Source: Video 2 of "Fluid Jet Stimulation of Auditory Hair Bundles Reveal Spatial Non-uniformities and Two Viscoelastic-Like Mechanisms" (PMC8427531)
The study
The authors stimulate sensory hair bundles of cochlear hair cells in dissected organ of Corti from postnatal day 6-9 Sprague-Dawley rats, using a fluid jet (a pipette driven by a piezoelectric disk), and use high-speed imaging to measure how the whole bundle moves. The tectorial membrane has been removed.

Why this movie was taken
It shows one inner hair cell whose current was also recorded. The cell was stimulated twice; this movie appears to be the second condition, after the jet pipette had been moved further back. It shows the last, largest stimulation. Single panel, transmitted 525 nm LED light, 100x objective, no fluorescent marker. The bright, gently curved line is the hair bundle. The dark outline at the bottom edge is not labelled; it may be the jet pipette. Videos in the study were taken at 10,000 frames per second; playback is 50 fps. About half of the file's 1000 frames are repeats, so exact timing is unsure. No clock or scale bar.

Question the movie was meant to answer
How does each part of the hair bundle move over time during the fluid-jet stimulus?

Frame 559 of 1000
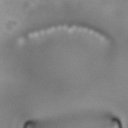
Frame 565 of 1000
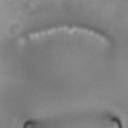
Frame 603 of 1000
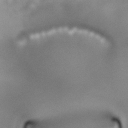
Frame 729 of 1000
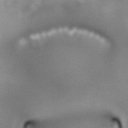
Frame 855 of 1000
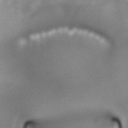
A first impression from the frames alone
The bundle stays slightly deflected forward while the nearby particle drifts backward, so lingering forward flow is a poor explanation of the slow tail. Seen: after release the arc keeps about 10-20% of its deflection at frame 603 and 5-9% at 729, reaching rest by 855 without visibly crossing it. Over the early part of this period the particle moves back toward the concave side. Inference: if the particle reports flow, the residual flow is backward and would push the bundle past rest, not hold it forward. The tail would then be a memory within the bundle or its attachment: viscoelastic pivots and links, or tip links that slackened during the push and are regaining tension. The earlier notes left residual flow as an equal alternative; the opposed directions weaken it.

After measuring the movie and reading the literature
Fluid drifts back while hairs stay slightly forward
After the fluid push on one inner-ear cell ended, its sensory hairs took tens of milliseconds to settle while three specks of debris moved back towards the jet, so leftover forward flow is unlikely to be what holds the hairs forward, although the height of the specks is unknown.

What remains untested comes first: the height of the debris is unknown, there are no bead controls, and only this one recording contains usable specks.

When the jet stops, this inner hair cell's bundle returns slowly. It keeps 37% of its deflection at frame 565, 13% at 603, 4% at 729, 1.5% at 855 and about none after 900. All 16 columns show the tail at 603. It also appears in the other movie, an outer hair cell, in 15 of 16 columns.

The first reader argued from one ring-like particle that residual flow is backward. That particle alone is weak evidence. It almost stops while the jet is still on and returns near its start, so it may be elastically held. My first report stopped there. A further search of the frames found two more specks in front of the bundle, and they speak for the reader. One travels about 63 pixels towards the pipette from frame 647 to 995, at 0.69 pixel per frame near 680, slowing to 0.03. The other follows a similar slowing course. Static debris before the pulse, the pipette and the tissue barely move by comparison. So three of three tracked particles move back towards the jet while the bundle is still 7% down to 1% forward. A short tether cannot easily explain the long path.

The inference is that fluid near this bundle flows backward after release, and that lingering forward flow is a poor explanation of the tail. That leaves the bundle's own passive memory as the best account. The paper already plots this return (Fig 8B), shows average tails for outer hair cells (Fig 6A) and models them with springs and dashpots (Fig 7). Which structure stores the memory is not shown here. Tip links are disputed: creep was strongly reduced by EDTA in Tobin and colleagues, but is reported to survive BAPTA here and to be diminished, not abolished, by fixation.

Several results go against a strong claim. Between frames 557 and 647, where most of the return happens, only the ring particle is available. Fibres in front of outer hair cell bundles show no undershoot after release. Some middle and right columns dip 1-3% below rest late on, where a backward push could contribute. The ring's stall during the pulse does not fit a steady flow at its position.

What is left as new is modest: a backward drift of debris after release in one recording the authors already call artefactual because of debris. I found no account of it in the paper or in one search. It matters mainly as a caution about reading the release phase of fluid-jet data.

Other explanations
1. Lingering forward flow at bundle height, tracers lying in another layer: 0.12. For: height unknown. Against: 3 of 3 tracers backward; no forward tail on fibres.
2. Slow equilibration of force behind the bundle: 0.15 as contributor. For: fibre behind an OHC bundle creeps (Fig 6E). Against: authors cite similar creep with fibre stimulation.
3. Ring particle tethered or gel-held: 0.4. For: it stalls in the plateau, creeps much like the bundle and returns near its start. Against: A and B return with no sign of a tether, so reversible fluid movement could also return it. Either way A and B carry the flow argument.
4. Debris or gel drag on the bundle: 0.1 as contributor. For: left third has the largest late offset. Against: tail in all thirds, in Fig 8A and in Video 1.
5. Tip-link or myosin relaxation: 0.25 as contributor. For: EDTA strongly reduced creep in Tobin 2019. Against: source says creep survives BAPTA and is diminished, not abolished, by fixation. This movie cannot tell.
6. Image drift or tracking artefact: 0.02; static controls.

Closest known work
PMC8427531 (source, opened): nearest. Same movie; plots the tail, names debris, argues jet force is step-like and creep is passive viscoelastic. Left as new: the backward drift of debris after release, measured against the tail, in one recording.
PMC6464607 (Tobin 2019, passages opened): rat IHC and OHC creep under fluid jet, strongly reduced by EDTA; fluid velocity mapped with 200-nm beads; standing flow nulled by pressure. The passages read contain no bead tracking after a step ends.
PMC3591416 (passages opened): frog saccular bundles recover from prolonged deflection on two time scales; different organ and stimulus.
Caprara 2019 and 2020 were not found in searches, so known only through the source. One search for fluid-jet backflow found nothing closer.

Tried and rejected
My first reading, that the ring particle is tethered and the direction argument fails, rested on one particle; two further tracers reversed the second half and weakened the first. My point that particle and bundle both move backward is true but does not answer the reader, who compares bundle displacement with flow direction. First tracer B track locked onto static background and was discarded; redone backwards from frame 991. Late ring centroids contaminated by bundle halo, not used. Ring template failed at 571-579. Extreme end columns excluded: the particle makes a false bump there. First Video 1 mean flipped between two levels; replaced by per-column values. Image drift rejected. A dark object at the top edge, near (78, 3), was seen but not tracked.

